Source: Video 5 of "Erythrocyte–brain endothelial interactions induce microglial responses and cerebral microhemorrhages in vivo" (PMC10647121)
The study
The authors treat mouse red blood cells (RBC) outside the body with the oxidative stressor tert-butylhydroperoxide (t-BHP, 3 mM, 30 min) to age them artificially, or with PBS as control. They label the cells, inject them into the bloodstream of adult male Tie2-GFP mice, and study how they interact with the brain vessel wall.

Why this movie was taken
It is a high-resolution view of single RBC in capillaries of a living, isoflurane-anaesthetised mouse 4 h after injection of t-BHP-treated RBC; a companion movie revisits the site at 24 h. It was taken by two-photon microscopy (920 nm, 16x objective) through a cranial window over the somatosensory cortex. Green is GFP in endothelial cells, which form the vessel walls; red is PKH26 on the injected RBC, so the mouse's own RBC are unlabelled. Single panel, 80 frames. High-resolution recording was at 32 frames/s, but the real interval between the frames of this file is not stated. No clock or scale bar is visible.

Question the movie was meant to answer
How do the labelled, t-BHP-treated RBC behave inside brain capillaries 4 h after injection?

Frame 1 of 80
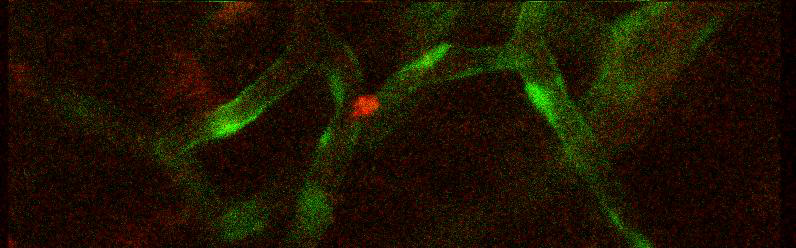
Brain capillaries are tubes barely as wide as a red cell, walled by thin, tight-junction-sealed endothelial cells, so RBC normally deform and pass through in single file, delivering oxygen as they go. Here GFP outlines a branching capillary network. The brighter, swollen patches along its walls are probably endothelial cell bodies around their nuclei, and the fainter tubes lie partly out of the focal plane. The host's own RBC are unlabelled, so the dark lumens cannot be read as empty or unperfused.

The experiment asks whether oxidative damage changes this passage. In other work, t-BHP makes RBC expose phosphatidylserine, and cultured brain endothelial cells then bind and engulf them (PMC6135875); oxidised membranes and haemoglobin probably also stiffen the cell. Treated RBC could therefore lodge mechanically or stick to endothelium.

Four hours after injection, a PKH26-labelled body sits at a capillary junction, at the mouth of a side branch and against or within the wall's outline. It may be one RBC or more than one overlapping. It is compact and sharply bounded; a cell at typical capillary speed, roughly a millimetre per second (PMC12081204), would probably look sheared or smeared by the scan, so it may be slow or stopped. One frame cannot prove arrest, nor separate plugging from adhesion or place the body inside the lumen rather than in the wall. The diffuse PKH26-channel haze nearby may be out-of-focus labelled cells or tissue autofluorescence.

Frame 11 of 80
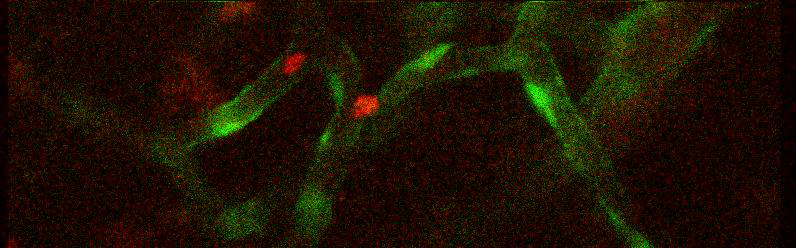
Blood is still flowing through this network, and a t-BHP-treated RBC travels with it while the labelled body at the junction stays put. The newcomer, the second labelled RBC to follow, enters from the feeding capillary, slows at the fork, then turns into one daughter limb and speeds up slightly, tilting to lie along that limb's axis. It probably lingers because it meets the dividing wall where flow splits, and must reorient and deform. It covers only about one and a half cell lengths after reaching the fork. If frames are 1/32 s apart, that is tens of micrometres per second, far below typical capillary speed, but the interval is unknown.

The junctional body keeps its position and outline throughout, which strengthens the case for arrest. It covers about one and a half times the area of the moving cell, so it may be two overlapping RBC. Oxidative treatment therefore does not immobilise every cell. The arrested body also carries more GFP-channel signal than the moving cell, perhaps from overlapping endothelium or autofluorescence. Adhesion, plugging and a position within the wall all remain possible, and flow in its own segment is untested.

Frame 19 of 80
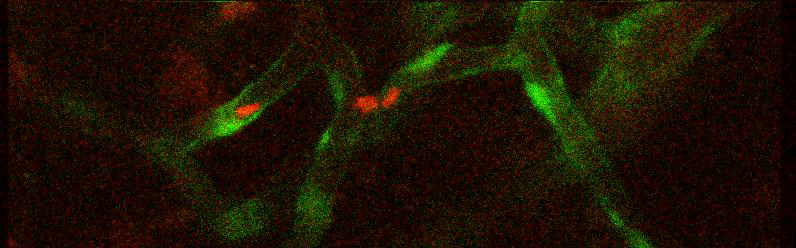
The second t-BHP-treated RBC has now stopped too, part-way along its daughter limb. It travelled at a nearly steady pace, then halted abruptly by frame 15 and has held its place since, elongated beside the strongly GFP-positive wall where an endothelial cell body probably bulges into the lumen. A stiffened cell could wedge at such a narrowing, or exposed phosphatidylserine could catch on endothelium. Stalled flow in the limb would look the same, since unlabelled blood is invisible. Its GFP-channel signal rose as it neared this wall, favouring overlap with endothelium.

At the junction, a second PKH26-labelled body appears at frame 16 beside the resident cell, separates by frame 18 into the mouth of the neighbouring limb, then pauses. The resident shrinks as this happens and the two outlines together cover more area than before, so two overlapping cells probably lay there, as its size had suggested; fragmentation of one cell is possible and a newcomer rising into focus less likely. Arrest there may therefore be partly reversible.

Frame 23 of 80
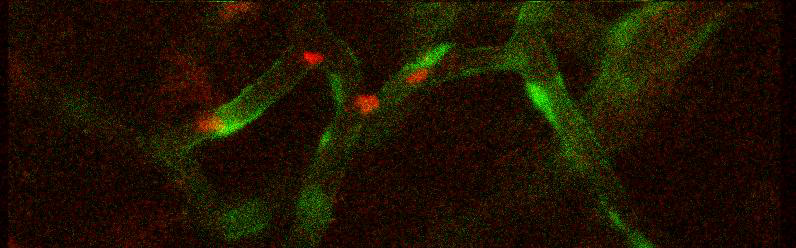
Flow has picked up again in both limbs at almost the same time, so the pauses were temporary. The RBC held beside the GFP-bright endothelial swelling inches forward by frame 21, then slips past most of it to the taper beyond, still about two cell lengths short of the next branch point, blurring as its depth or orientation probably changes. The body freed at the junction waits until frame 21, then moves down the neighbouring limb. It is cell-sized and changes outline as it goes, which favours a whole RBC tumbling or deforming over a fragment. This near-synchrony suggests a shared dip in flow, perhaps from an upstream obstruction, more than separate adhesion or wedging at each site; I would soften the earlier reading of a halt at the narrowing.

A third labelled RBC enters from the feeder at frame 20, then slows and flattens at the fork, as the second did, supporting delay at the dividing wall; in a microfluidic network, RBC likewise linger at branch apices (PMC11480766).

The junctional RBC stays put while its neighbour leaves. Local flow therefore has not dislodged it, so adhesion gains ground, though a sheltered pocket or a position within the wall remains possible.

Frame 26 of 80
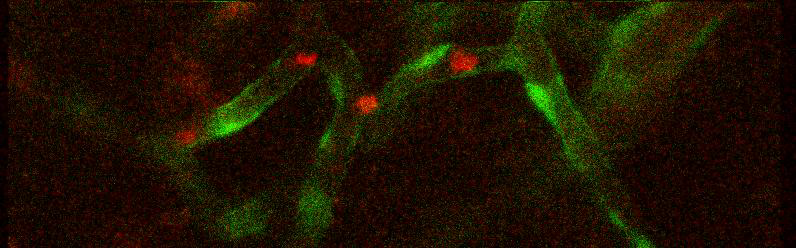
Flow seems to falter in the neighbouring limb, while the other limb slows much less. The RBC freed from the junction slips past the GFP-bright endothelial swelling in one large step by frame 24, covers less than half that distance next, and is nearly still by frame 26. In the other limb, the second RBC keeps advancing by a third of a cell length or more per frame, its steps shrinking only slightly; it is still compact and visible, so its earlier blur did not mean it was leaving focus. The third still barely creeps at the fork, as it has since reaching the dividing wall. The sharp stop is therefore probably local to the freed cell's limb, through drag or slower flow there, although a weak shared dip is possible.

The freed cell was slim and oblique beside the swelling, then turned broadside and now nearly spans the lumen. It probably squeezed through and re-expanded, or tumbled to show its disc face. Either way, it was not too rigid to pass, and its halt beyond the swelling argues against wedging there.

The junctional RBC stays fixed, its outline only flickering.

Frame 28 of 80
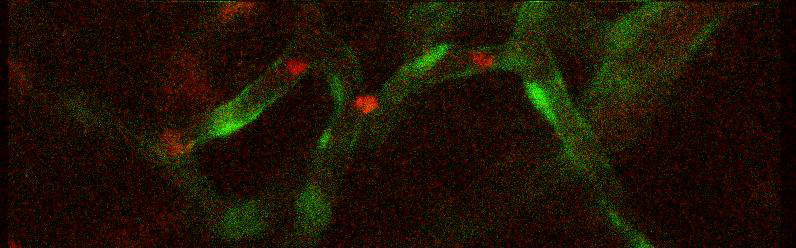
Blood moves the freed RBC again, so its stop at frame 26 was brief. With slightly larger steps it covers nearly a cell length toward the next branch point. Over the same two frames the third RBC leaves the fork and enters the limb the second took, advancing by more than half a cell length. The second RBC, ahead of it in the same limb, does not speed up at all. The two departures therefore need no shared rise in pressure: the third may simply have turned off the dividing wall, and the freed cell may have escaped local drag.

The freed cell no longer spans the lumen: it narrows and tilts as it goes, so its broad profile was more likely a passing orientation than a plug. Some of the shrinkage could be loss of focus. The second RBC moves on, then fades and spreads as it nears the branch point, where it is probably turning or dipping out of the focal plane.

The junctional RBC does not share this motion, which keeps firm attachment or a sheltered position the leading explanations.

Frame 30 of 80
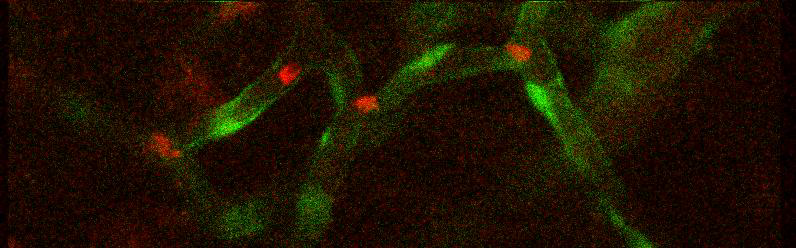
Flow through the two limbs differs clearly. The RBC freed from the junction speeds up, covering more than one and a half cell lengths to reach the next branch point. The third RBC covers only about half a cell length in the other limb, with no gain in pace, as it turns to lie along the capillary axis. A shared pressure change alone therefore does not explain the motion. Resistance probably differs between the limbs, perhaps because the second RBC, stiffened or not, is delaying flow at the far end, though unlabelled blood hides this.

The second RBC sharpens again and stretches across the limb's axis, creeping a little toward the faint connecting vessel. It is probably reorienting at that branch point, so its earlier fading did not mark its departure out of focus.

The freed cell gains GFP-channel signal at the branch point, supporting overlap with endothelium rather than a property of arrested cells. The junctional RBC remains fixed.

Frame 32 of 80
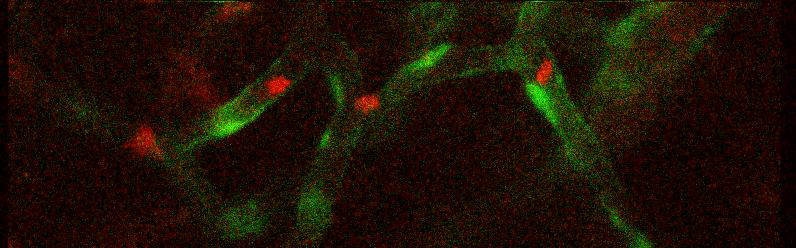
Blood keeps flowing through both limbs, and the moving RBC are now choosing exits at branch points. The freed cell rounds its branch point without pausing and enters the descending capillary, covering almost one and a half cell lengths in two nearly equal steps. Its outline swings within one frame from lying along its old path to a slim profile across the new limb, probably a disc tumbling in uneven flow, though bending is possible. Its GFP-channel signal falls after the branch point, again favouring overlap with endothelium.

In the other limb, the third RBC advances about two-thirds of a cell length, slightly faster than before. The second moves on by a similar distance into the faint connecting vessel, broadening as it goes. Their matched pace fits cells carried in one stream. The second therefore is not lodged at the branch point, which weakens my suggestion that it was obstructing flow. This limb remains slower, so resistance probably still differs.

The junctional RBC stays fixed.

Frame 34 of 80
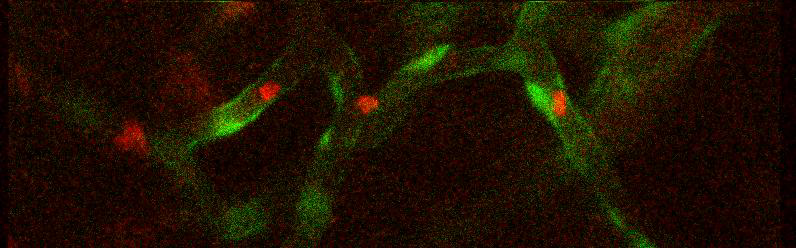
The freed RBC is passing a narrowed part of the descending capillary, where a GFP-bright swelling, probably an endothelial cell body, bulges toward the lumen. It covers most of a cell length in its first step and somewhat less in its second. It turns from slim and oblique to squat, then slim again as it fills much of the gap between the swelling and the opposite wall. It is probably turning or deforming to fit, so the modest slowing could reflect drag there. Its GFP-channel signal rises again beside the swelling, supporting overlap with endothelium.

In the other limb, the second and third RBC both slow, each covering a little under half a cell length in small, even steps. Their matched pace again suggests one stream whose flow has weakened, rather than separate sticking. They slow before the freed cell does, so a shared pressure drop is possible but not established.

The junctional RBC remains fixed; three treated cells moving around it show that arrest is not the general behaviour here.

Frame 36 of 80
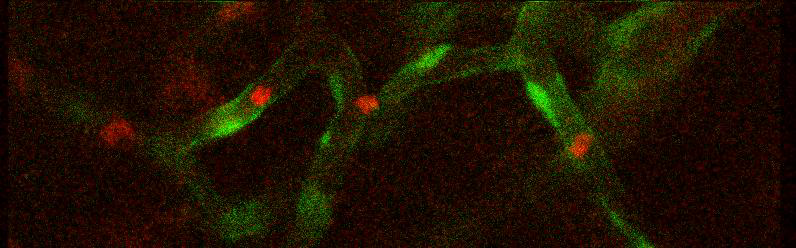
The freed RBC has cleared the endothelial narrowing in the descending capillary. It advances about one and a quarter cell lengths in the first step, faster than beside the swelling, then only about half that distance in the second. The quick exit fits drag at the narrowing easing. It now lies obliquely across much of the lumen, where it may meet more resistance, though a momentary drop in flow would slow it the same way. Its GFP-channel signal dips after the swelling and rises again near the far wall, consistent with overlap.

The other limb does not share this surge: the second and third RBC each creep about half a cell length in near-even steps. The freed cell's change in pace is therefore probably local to its own limb. The third cell has reached the GFP-bright swelling where the second once stopped, without stopping so far, which further weakens wedging as the cause of that earlier halt.

The junctional RBC remains fixed.

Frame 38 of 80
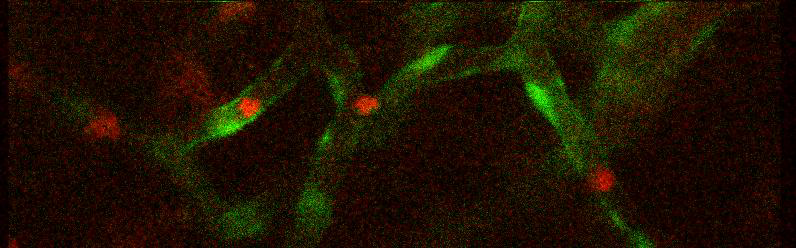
The freed RBC keeps moving through the descending capillary, so its oblique position across the lumen was not the start of a plug. It picks up again, covering most of a cell length in the first step and nearly a full one in the second. It goes from oblique to rounded, probably by turning or relaxing its shape. Its GFP-channel signal falls as it reaches a stretch where the wall is barely visible, again favouring overlap with endothelium. This stretch may be thin endothelium between cell bodies; the cell stays in line with the vessel beyond, so the faint wall does not suggest that it has left the lumen.

In the other limb, the second and third RBC remain slow and closely matched, moving similar distances in near-even steps, as expected of one stream. The third now slides along the GFP-bright swelling where the second once paused, with no extra slowing, so that site is not an obligatory trap.

The junctional RBC remains fixed.

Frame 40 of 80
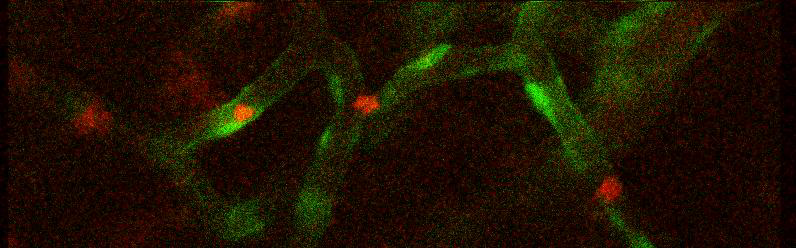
The freed RBC brakes sharply in the descending capillary, after its steady run through frame 38. It advances a little under half a cell length to frame 39, then almost nothing to frame 40, staying rounded just before the next GFP-positive wall segment. A narrowing there could be catching it, but only part of the wall is visible, so the lumen's width is uncertain. Adhesion or a local fall in flow would look the same, and this cell has already restarted after earlier pauses.

The other limb does not brake with it: the second RBC covers more than half a cell length along the connecting vessel, its second step the larger, while the third slows to a little under half a cell length in total. The freed cell's near-halt is therefore probably local. The third gains GFP-channel signal against the bright endothelial swelling, again as overlap would predict, and now lags behind the second, so mild drag there is possible.

The junctional RBC remains fixed.

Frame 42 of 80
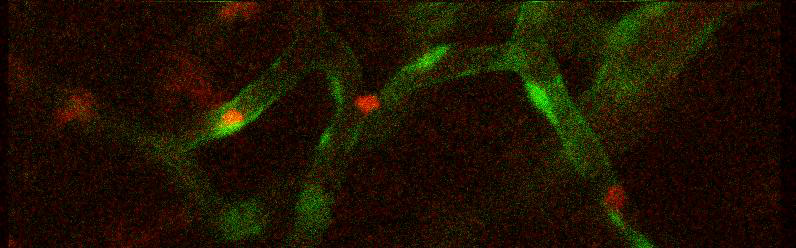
The freed RBC had not lodged in the descending capillary. It scarcely moves to frame 41, then creeps about a third of a cell length by frame 42, slimming as it meets the next GFP-positive wall segment. It is probably turning or squeezing to enter a tighter stretch, although its dimming PKH26 signal means that partial loss of focus could also make it look smaller.

The other limb keeps moving while this cell is held, which again favours a local delay. There, the third RBC advances just over half a cell length along the bright endothelial swelling. The second moves well over half as far again, or nearly so, and the gap between them has been widening. Drag on the third is plausible, but they now occupy different segments, where calibre, slope and divided flow can also alter apparent speed. The second's faint, spread outline suggests it is leaving focus.

The junctional RBC remains fixed.

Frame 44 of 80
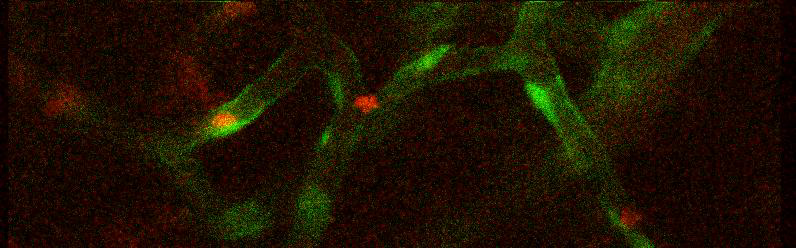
The freed RBC gets through the place that delayed it in the descending capillary, so that delay was reversible and did not end in a plug or lasting adhesion. It advances a little over half a cell length in each of two nearly equal steps, now sliding along one side of the GFP-positive wall segment that had seemed to lie ahead of it. It looks fuller than at frame 42, so the earlier slimming was probably a turn or brief squeeze. Its dim, softened outline still allows some loss of focus, and the opposite wall is too faint to show how tight the lumen is.

The other limb does not share this recovery. The third RBC creeps less than half a cell length along the endothelial swelling, while the second, faint and spread but still visible, moves somewhat farther. The release is therefore probably local, although flow could have been redistributed between the limbs.

The junctional RBC remains fixed, unlike the freed cell's temporary pauses.

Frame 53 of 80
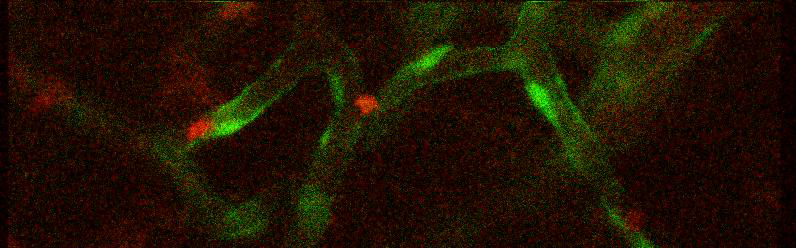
Movement in the network now fades almost to a standstill, and only one cell clearly restarts. The third RBC moves about half a cell length, leaving the bright endothelial swelling by frame 47, holds until frame 51 where its limb tapers toward the next branch point, and advances again by frame 53. The second, faint and spread in the connecting vessel, stops at about the same time, by frame 48, but afterwards shifts by only a fraction of a cell length. A shared dip in flow along this stream could stop both, or the second may have stalled and slowed the blood behind it.

The freed RBC stalls sooner, right after frame 44, and creeps only a fraction of a cell length by frame 53, so it does not share the third cell's restart. Its release at frame 44 was thus short-lived, so my view that it could not plug or adhere there was premature; drag, adhesion or slow flow in its own limb could hold it.

The third cell's GFP-channel signal falls as it leaves the swelling, again as overlap predicts. The junctional RBC remains fixed.

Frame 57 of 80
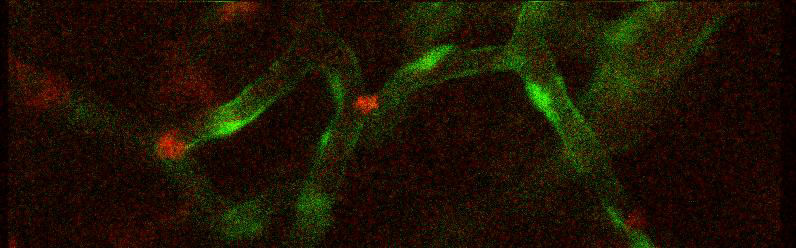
The third RBC reaches the branch point at the end of its limb and is delayed there, much as the second RBC was and as both were at the first fork. It leaves the taper in successively shorter steps, from just under half a cell length to about a third by frame 56, then barely moves. That passage shows that the taper was not a lasting block. The cell changes from elongated along the limb to rounded and broad as it arrives, probably relaxing or turning face-on where the lumen widens and flow divides. Delay at the dividing wall is likely, but another dip in flow could stop it too.

The freed RBC stays essentially in place in the descending capillary. Because the third cell advances meanwhile, a shared lull does not explain this hold; local drag, adhesion or slower flow in that limb are possible. The second, diffuse and out of focus, also shows no clear advance in the connecting vessel, although the third has moved up behind it. The junctional RBC remains fixed.

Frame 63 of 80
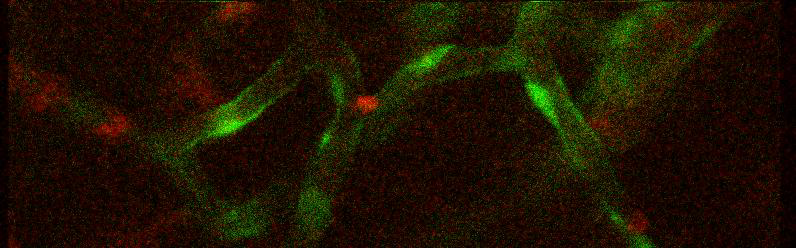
The third RBC was only delayed at its branch point: it barely moves to frame 58, then leaves along the faint connecting vessel the second took, covering about two cell lengths by frame 63. Its steps rise to about half a cell length around frame 61, then shrink slightly. It goes from rounded to angular and oblique, probably turning or bending around the dividing wall, so it keeps enough mobility to pass. Two cells taking the same exit suggests that this branch draws more flow, although two is few. Its GFP-channel signal falls as it leaves the wall, as overlap predicts.

The second RBC does not advance as the third closes in. That stretch of the connecting vessel was dark until the second cell arrived, so the diffuse signal there is that cell, stalled or sinking slowly out of focus, rather than a fixed background source. Blood must still move in the vessel to carry the third, so the second does not seal the stretch behind it, unless other branches drain it.

The freed RBC stays essentially in place meanwhile, strengthening the case for a local hold through adhesion, drag or weak flow in its limb. The junctional RBC remains fixed.

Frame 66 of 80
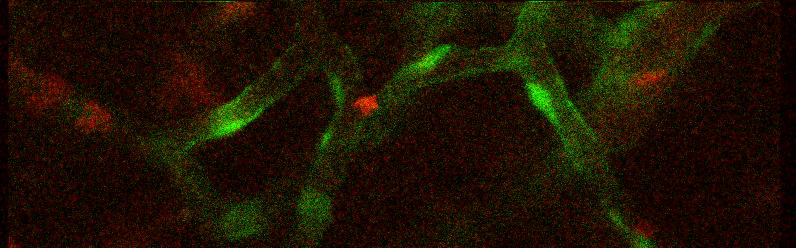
The hold on the freed RBC in the descending capillary loosens. That cell stays put to frame 64, then creeps forward by about a third of a cell length by frame 66, dim beside the next GFP-bright wall segment. The third RBC never stops in this interval: it slows to about a quarter of a cell length per frame, then regains a little under half, staying broad and irregular. Both gain some speed by frame 66, which allows a small common change in flow, but the change is modest and the freed cell's much longer hold points to extra drag or brief adhesion.

A further PKH26-labelled body moves through the wider, defocused vessel beside the descending capillary. It is diffuse until frame 65, then appears farther along as a sharp, elongated cell after a larger step. It is probably one RBC rising into focus and aligning with flow, though two cells are possible.

The second RBC, ahead of the third, still does not advance, so it is probably stalled. The junctional RBC remains fixed.

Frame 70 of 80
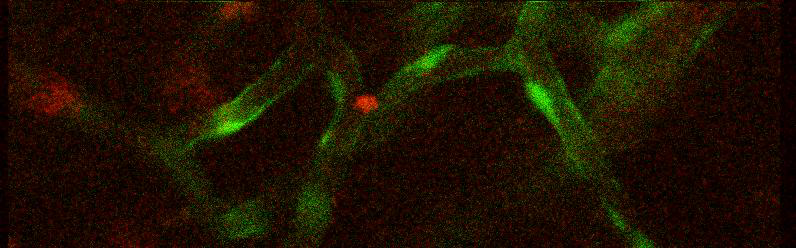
The freed RBC finally escapes the hold in the descending capillary: it advances a little over one cell length to frame 67 and is beyond the field by frame 68. Its long stop was therefore reversible, ruling out a lasting plug or firm adhesion at that spot, though temporary drag or sticking remains possible.

The RBC in the wider vessel runs much faster, covering about two cell lengths to frame 67 before leaving at the edge by frame 69. It changes from elongated to compact and brighter, probably turning in a roomier lumen or rising into focus. Its larger steps fit a higher-flow vessel than these capillaries, although arteriole or venule cannot be told.

The third RBC runs up against the stalled second. It advances by roughly half a cell length per frame along the connecting vessel until their outlines merge by about frame 69, then stops. The joint PKH26 signal is about twice that of the second alone, so two cells now sit together, touching or at slightly different depths. The second may be blocking the way, or both may have met the same narrowing or a lull in flow.

The junctional RBC remains fixed as cells leave in other vessels.

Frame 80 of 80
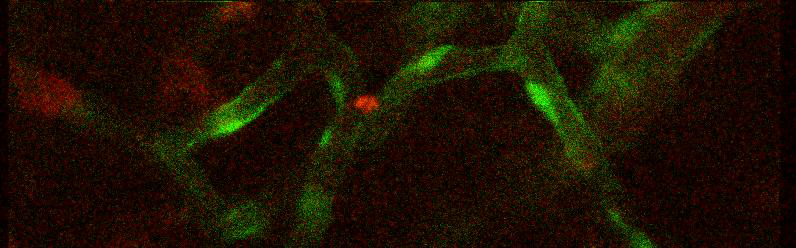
The second and third RBC stay together in the faint connecting vessel, so two more treated cells end the movie at rest. Their joint PKH26 signal holds its place and total strength through frame 80; only its bright core dims and spreads slightly after about frame 77, probably a small change of depth or orientation. The vessel is out of focus here, so touching, adhesion, wedging and stalled flow cannot be told apart.

No distinct mobile RBC crosses the in-focus limbs, so their flow is untested here. A faint PKH26-channel patch in the descending capillary at frame 80 is too weak and brief to count as another arrival.

The junctional RBC remains fixed to the end, its outline only flickering. Earlier, blood carried the freed cell away along the branch at whose mouth it sits, so it probably does not seal that branch. Adhesion or a sheltered position fits this best; a partial plug or a position within the wall remains open. At 32 frames/s the movie would span only 2.5 seconds, so lasting arrest needs the 24 h revisit, and blaming oxidation needs PBS-treated controls.

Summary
Endothelial tubes hardly wider than a red cell carry RBC in near single file, so branch points, wall bulges and local flow can all alter their passage. One t-BHP-treated RBC stays at the mouth of a side branch from frame 1 to 80. Another, overlapping it at first, separates around frames 16–18, passes two GFP-bright endothelial swellings, stalls from about frame 44 to 64, and leaves by frame 68. A second crosses the fork by frame 11, halts around frames 15–19, moves on, then stops in the faint connecting vessel by about frame 48. A third enters at frame 20, follows the same route, pauses at both branch points, and stops beside the second by about frame 69. A further RBC runs quickly through a wider vessel (frames 63–68). The mobile cells change outline as they pass, so they probably turn or deform. Most pauses look local, suggesting drag, lingering at dividing walls or brief adhesion. The frame interval is unknown; at 32 frames/s the whole movie lasts 2.5 seconds.

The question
Partly answered. Four hours after injection, treated RBC still circulate in brain capillaries, mostly in a slow, stop-and-go way (frames 11–70), while one stays fixed throughout (compare frames 1, 28, 53 and 80) and two end at rest together (frames 70–80). Arrest is therefore possible but not universal. In the companion movie of this site at 24 h, the fixed signal has gone and labelled RBC still pass, so this arrest was not permanent. In a PBS control movie at 1 h, one labelled RBC also holds a branch point for 60 of 80 frames and then leaves. A hold of this length is therefore not in itself proof of oxidative damage, although in two other t-BHP movies at 4 h the arrested cells stay for all 80 frames. The movie cannot separate adhesion, a partial plug, or a position within or beyond the wall, because unlabelled plasma and host RBC are invisible and depth is unresolved. With so few cells, the frequency of arrest is unknown.

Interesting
First, a body separates from the fixed cell (frames 16–18) and flows away along the branch whose mouth that cell occupies. The site may hold cells for unequal times, and the remaining cell probably does not seal the branch. I am moderately sure a whole cell left; one RBC fragmenting is possible, and the branch could have another feeder. Faster z-stacks with phosphatidylserine labelling or blocking and a plasma dye would test this.

Second, the limbs move mostly out of step. Pauses in the two limbs overlap around frames 16–21, but from frame 24 to 44 the step sizes of cells in separate limbs are not correlated, and the long stall after frame 44 is not shared. This favours local causes over shared pressure changes or the heartbeat. Confidence is moderate, with few cells and unknown timing. Plasma dye and a heartbeat trace would help.

Third, treated RBC may queue. The connecting vessel is dark until the second cell arrives, keeps its signal after that cell stops, and about doubles it when the third stops in the same place (frames 38, 53, 70 and 80). One slowed cell may thus hold up the next. Confidence is moderate, because the vessel is out of focus and the cells may lie at different depths. Refocusing there and counting cells over longer periods would tell.

